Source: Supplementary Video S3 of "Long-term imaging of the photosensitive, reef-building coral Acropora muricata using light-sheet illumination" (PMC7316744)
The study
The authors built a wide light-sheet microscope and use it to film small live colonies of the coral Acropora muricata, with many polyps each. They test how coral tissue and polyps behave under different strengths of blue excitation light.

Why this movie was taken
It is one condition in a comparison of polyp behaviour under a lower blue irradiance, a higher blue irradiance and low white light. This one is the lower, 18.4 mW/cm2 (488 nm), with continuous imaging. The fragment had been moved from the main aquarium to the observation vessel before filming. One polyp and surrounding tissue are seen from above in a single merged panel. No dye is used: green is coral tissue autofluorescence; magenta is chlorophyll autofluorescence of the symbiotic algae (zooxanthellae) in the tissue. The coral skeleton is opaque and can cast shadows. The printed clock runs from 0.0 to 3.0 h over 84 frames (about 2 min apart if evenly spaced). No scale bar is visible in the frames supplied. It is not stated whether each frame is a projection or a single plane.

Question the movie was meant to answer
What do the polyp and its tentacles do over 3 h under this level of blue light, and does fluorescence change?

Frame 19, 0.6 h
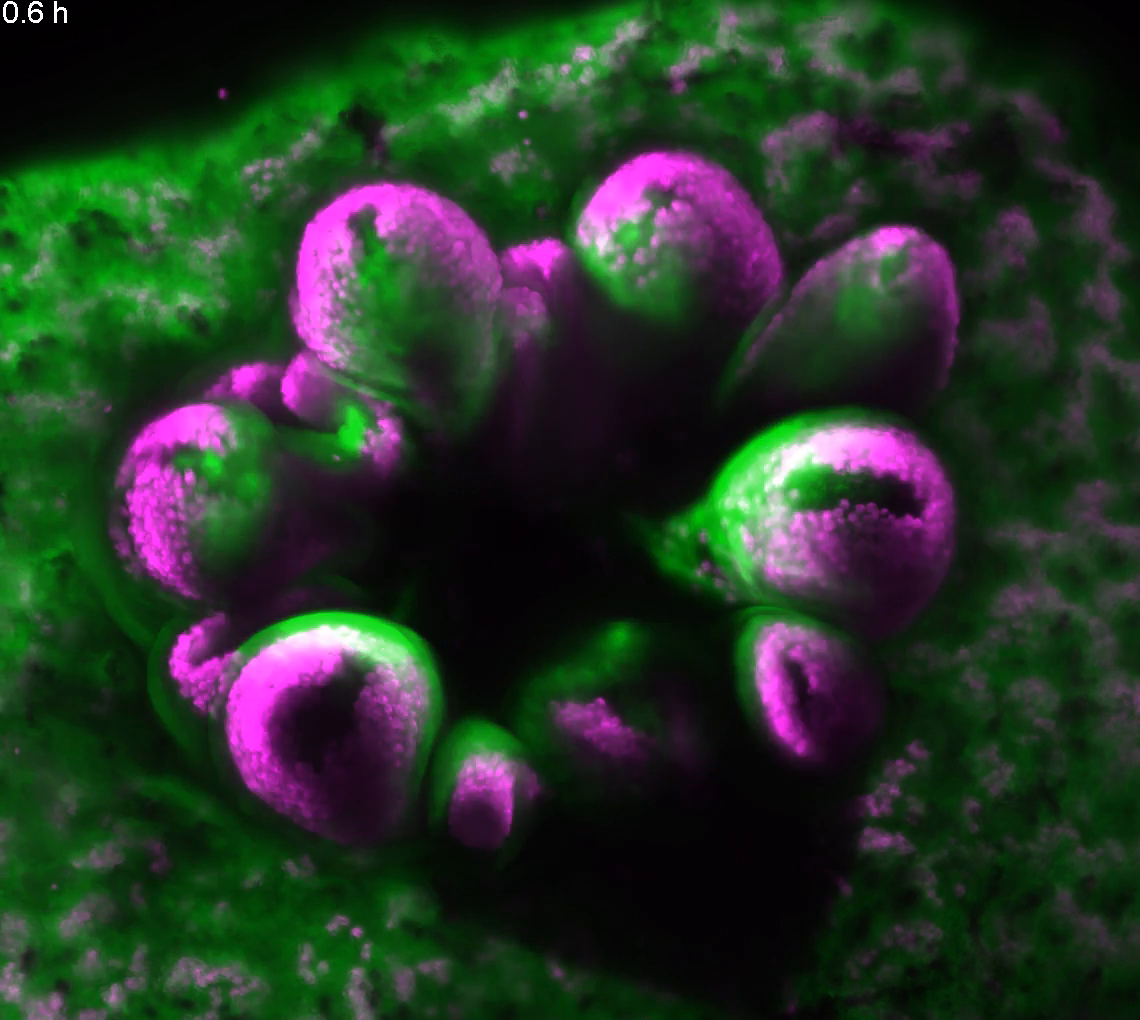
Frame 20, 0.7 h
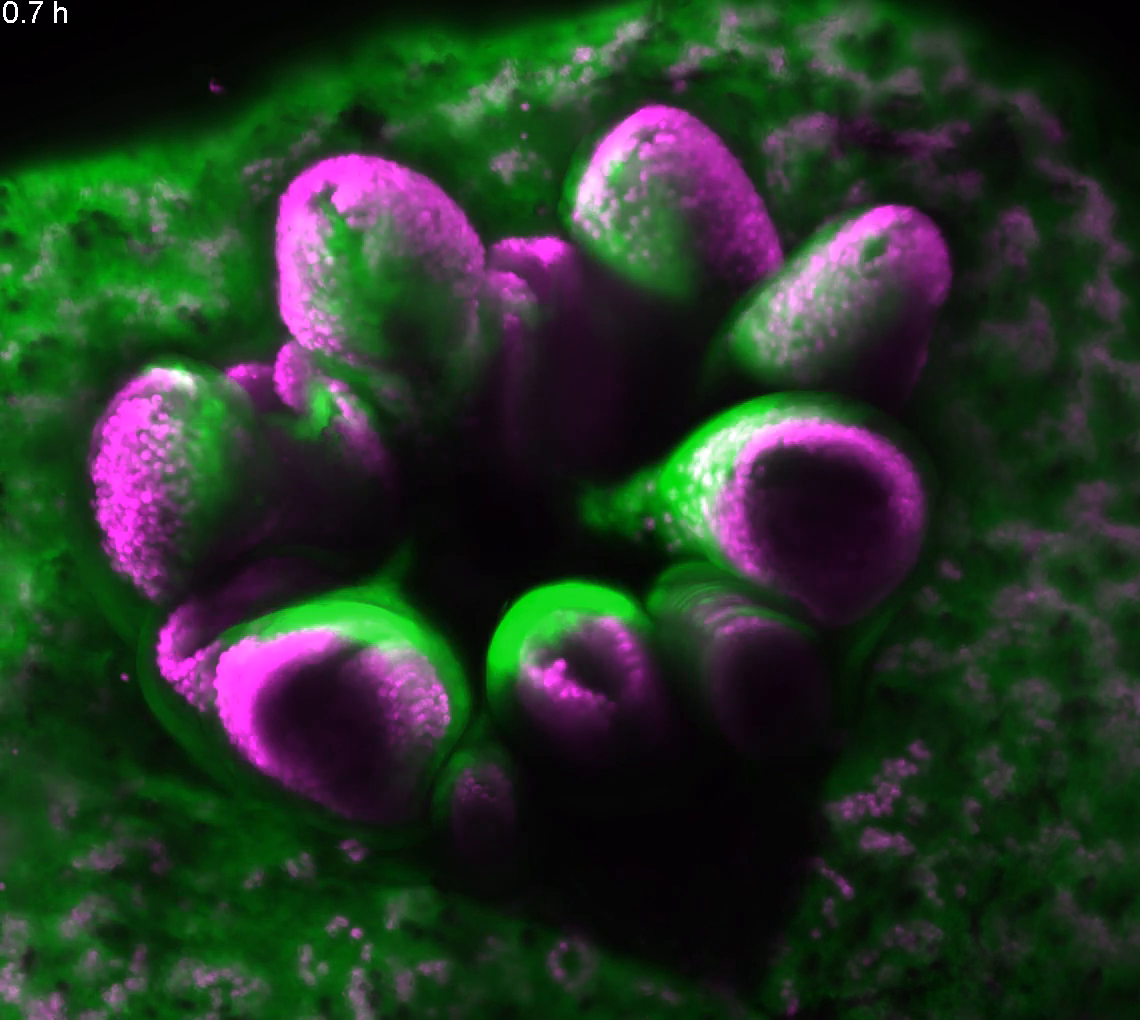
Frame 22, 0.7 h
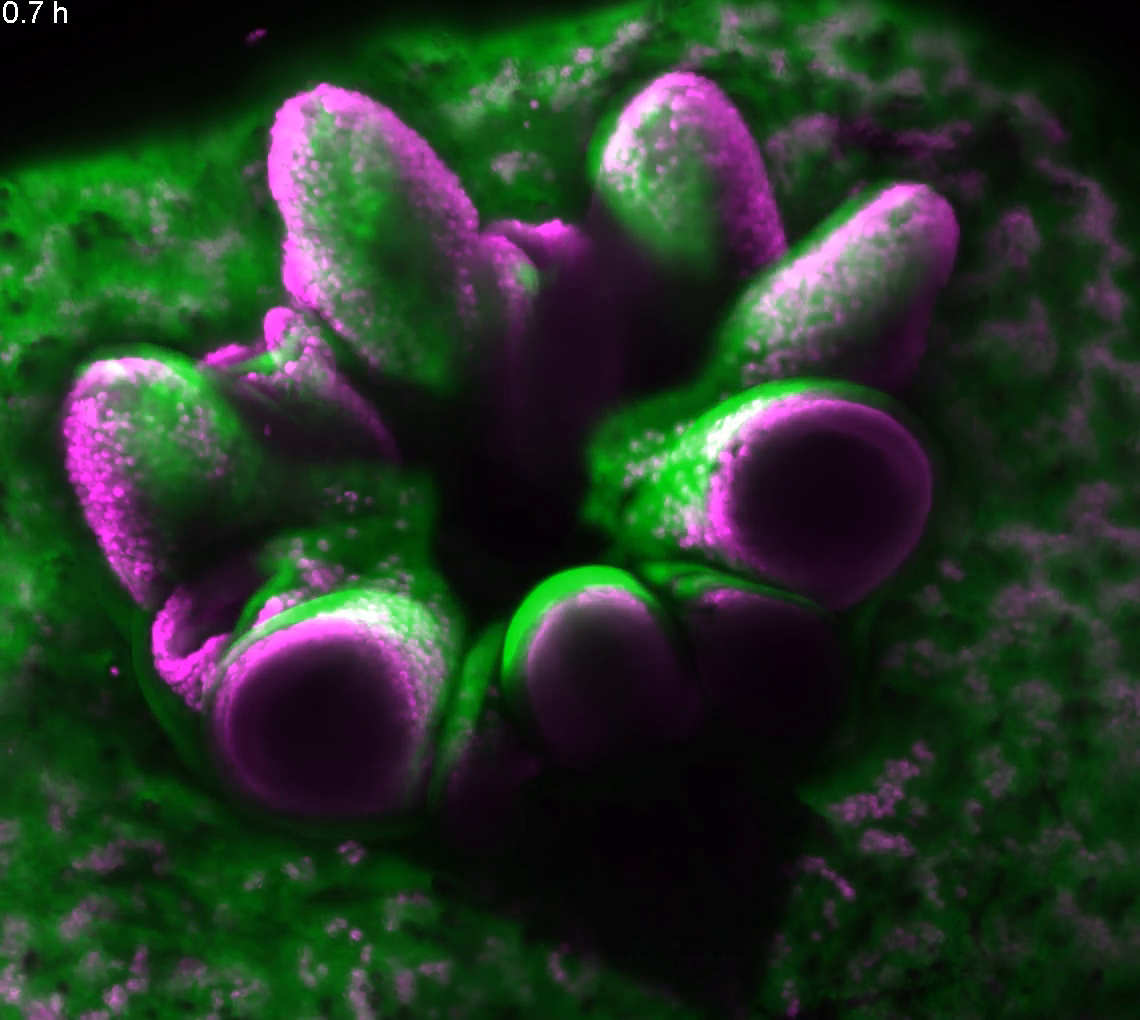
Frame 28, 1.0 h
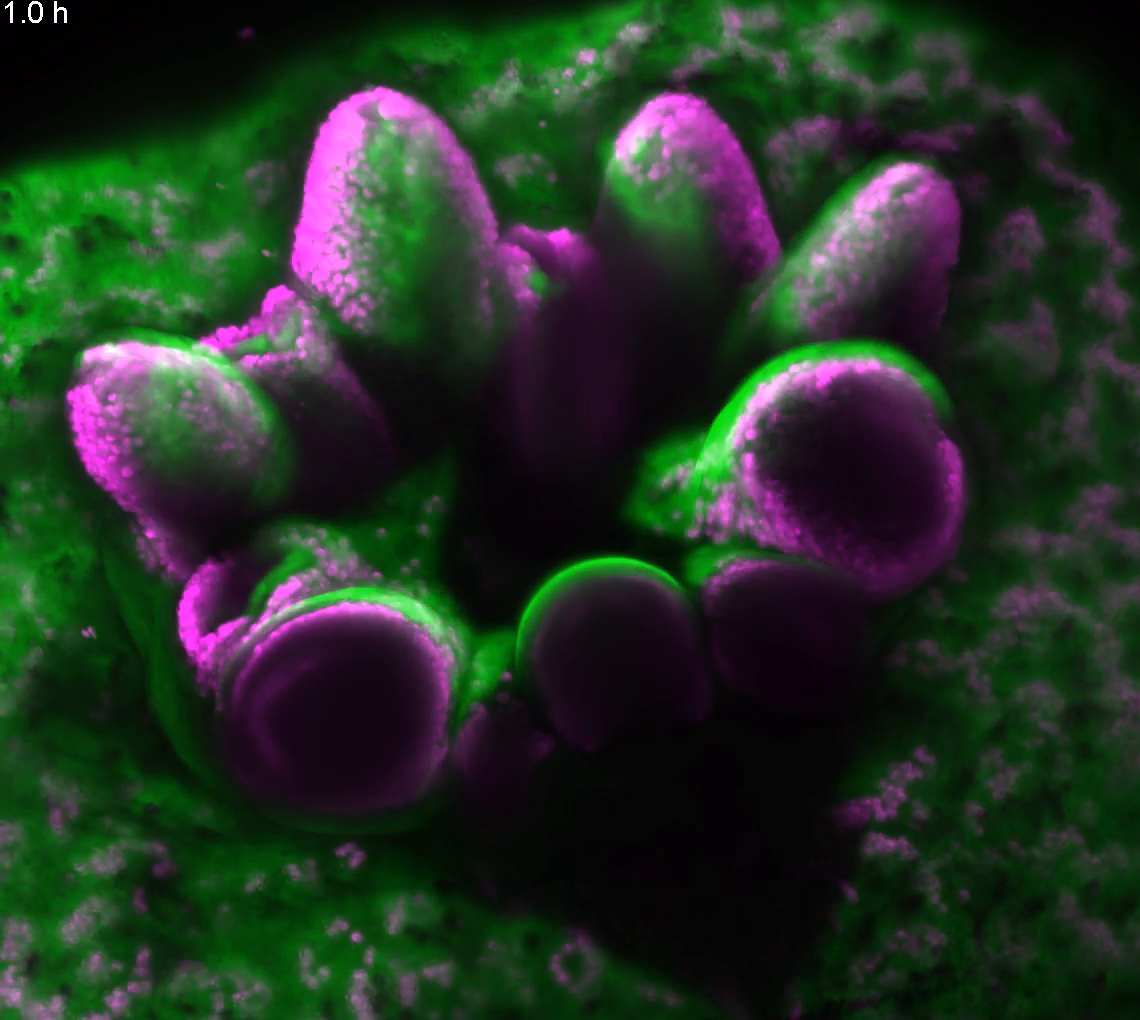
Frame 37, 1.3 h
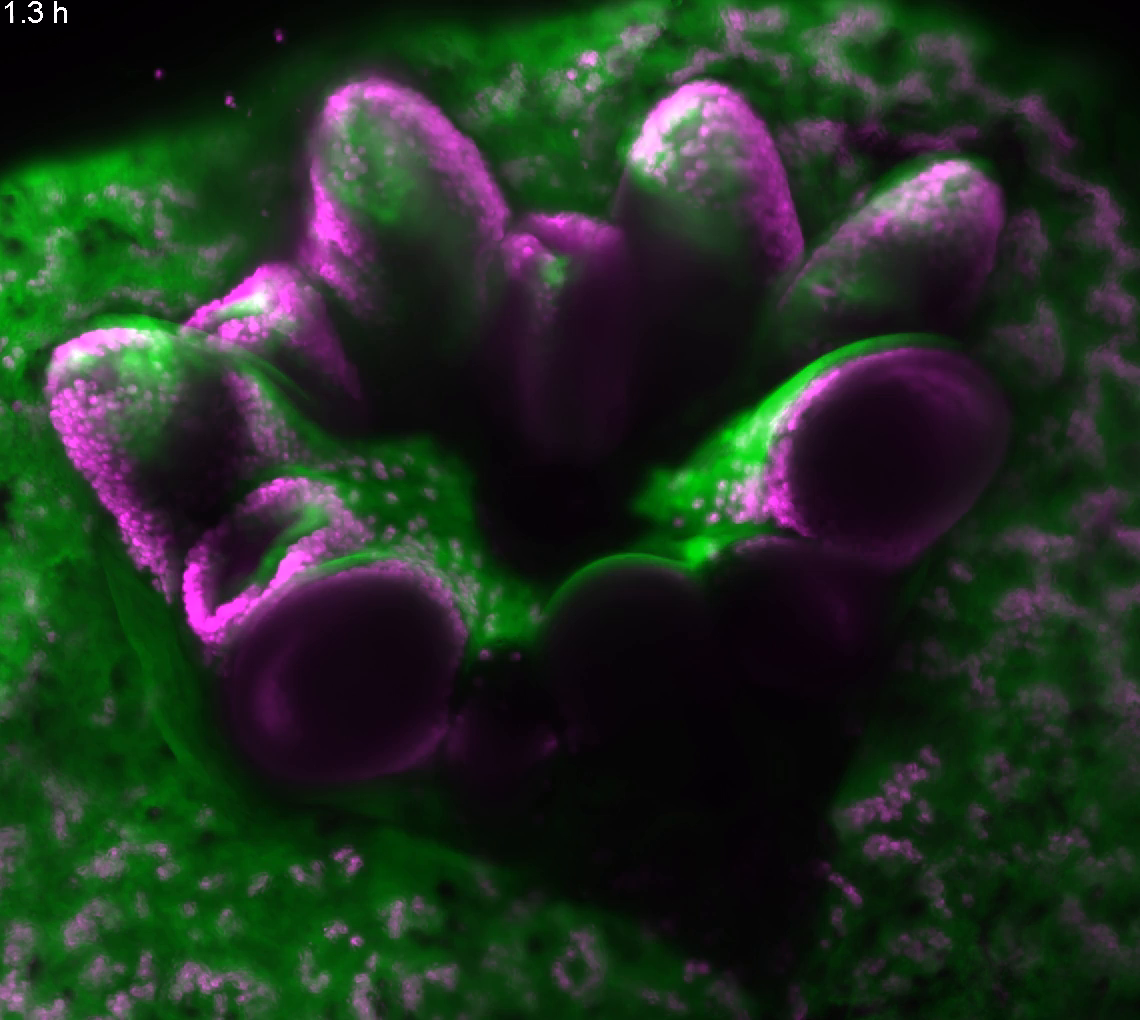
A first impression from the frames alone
Some tentacles stay infolded for an hour or more between fully inflated neighbours. Seen: about 12 tentacles can be counted late in the movie, roughly alternating large and small. Three small ones on one side keep a host-fluorescent fold or algae-ringed hollow long after their neighbours have filled; the dimpled one does so from about 0.9 h to 2.6 h. Established: Acropora polyps usually have two cycles of six tentacles. Inference: a common hydraulic pressure should inflate connected tubes together, so a long-lived infolded state suggests local muscle hold, a stiffer wall, a valve-like base, or two stable shapes (in or out). The notes describe the dimples but not the shared class of tentacle, its clustering on one side, or the stability.

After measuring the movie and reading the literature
Small coral tentacles stay tucked in longer
As one coral polyp opened, three of about six small tentacles stayed tucked into themselves for roughly one to two hours beside inflated neighbours, and two of the three then turned out within minutes.

What cannot be shown comes first. The cause of the delay is untested: there is no muscle label, pressure measure, drug or raw z-stack. The claimed special class and clustering are not established: three of about six small tentacles against none of six large gives p=0.18, and three adjacent small ones would arise by chance 30% of the time. No clear repeat was found in five other movies.

What is seen is real. The polyp opened from a retracted state. Three small tentacles stayed dimpled, folded or notched while large ones filled. Because the movie is a maximum projection, a dark hollow might be only a tube seen end-on or cut by the stack. Layer order can separate these. In inflated tentacles, moving outwards, algae come before green host tissue: 7 of 7 frames in the largest tentacle and 4 of 4 usable frames in another, by 7-28 pixels. A hollow ring in the six-hour movie also has this normal order, showing that a ring alone is not an infold. In the dimpled tentacle the order is reversed by 15-21 pixels at half-rise in 8 of 9 frames; one frame is ambiguous, and one of the eight disagrees by peak. In the notched tentacle, 3 of 3 frames, and the folded one, 2 of 2, green lies in the groove with algae further out. Depth overlap in a single-view projection remains possible, but unlikely in all three.

The folded tentacle opened at frames 42-43, after about 0.9 h, and the notched one at 60-62, after about 1.7 h, each within about 2-6 minutes. The dimpled one stayed clearly infolded at least 1.8 h and keeps a faint fold at the end; it was not seen to turn out.

A large tentacle passes through a fold too, for about four frames. The simplest reading is that infolding is a stage of ordinary emergence in which some tentacles linger. Motion elsewhere in the polyp was not exceptional at release, and with two events and 2.2-minute sampling a snap cannot be told from quick filling.

The paper plots whole-polyp area, bleaching and growth and in the passages read does not discuss single tentacles. Coral peptide work shows isolated tentacles can contract, and anemone tentacles have opposing muscle layers, so local hold is plausible but inferred. Searches found no direct match, in titles and abstracts only. This is a modest, genuine observation in one polyp.

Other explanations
1. Open tube cut by the edge of the stack. Methods use maximum projection; J, F and the S7 ring look hollow and have normal order, so this rival is real for them. Against it for B, C and most A frames: reversed order and, for B and C, later turning out. It may contribute to A after frame 73. About 12% as full account of A, <5% for B and C.
2. Projection overlap or shadow: could put green from another depth in a hollow, and single-view projection cannot exclude it frame by frame; but would have to persist in three tentacles. About 8%. Needs the raw z-stack; not available.
3. Crowding by large neighbours, as cause of delay: A and C are wedged, but other small tentacles between large ones filled early. About 30%; untested.
4. Release by whole-polyp twitch: motion outside each ROI at percentile 0.40-0.46 for B (41->43) and 0.69-0.82 for C (59->61); the step 40->41 before B is 0.86, and 61->62 at C is 0.85. Two events cannot decide; not supported.
5. Light injury: paper finds normal expansion and 9% fading at this dose. <5%, though this polyp has no no-light control.

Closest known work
PMC7316744 (opened): the source; same polyp, only whole-polyp area. PMC7287070 (opened at passages): GLWamide peptides contract isolated Euphyllia tentacles and mouth, and polyps; area-based, so it supports that tentacles can contract locally but the passages have no infolding. PMC4088927 (opened at passages): Nematostella tentacle is a tube continuous with the gastric cavity, with epidermal longitudinal muscle opposing gastrodermal ring muscle; gives a possible hold, no infolded tentacles in those passages. PMC7467937 and PMC4785229: abstract openings only. Infolding of retracted tentacles in anthozoans is recalled general knowledge, not verified. What is left as new: duration and one-by-one release of 2 of 3 infolded tentacles in one Acropora polyp.

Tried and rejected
First A profiles crossed a neighbour and misread three frames (replaced). Automatic tip height for C and hollow area for A failed and are not used. Profiles H22, A76, A84, F65 unusable. Twitch trigger not supported. Small-class and clustering claims dropped as established (p=0.18 and 0.30). First script failed on a missing module. Raw z-stack, muscle label and relaxant tests cannot be run.

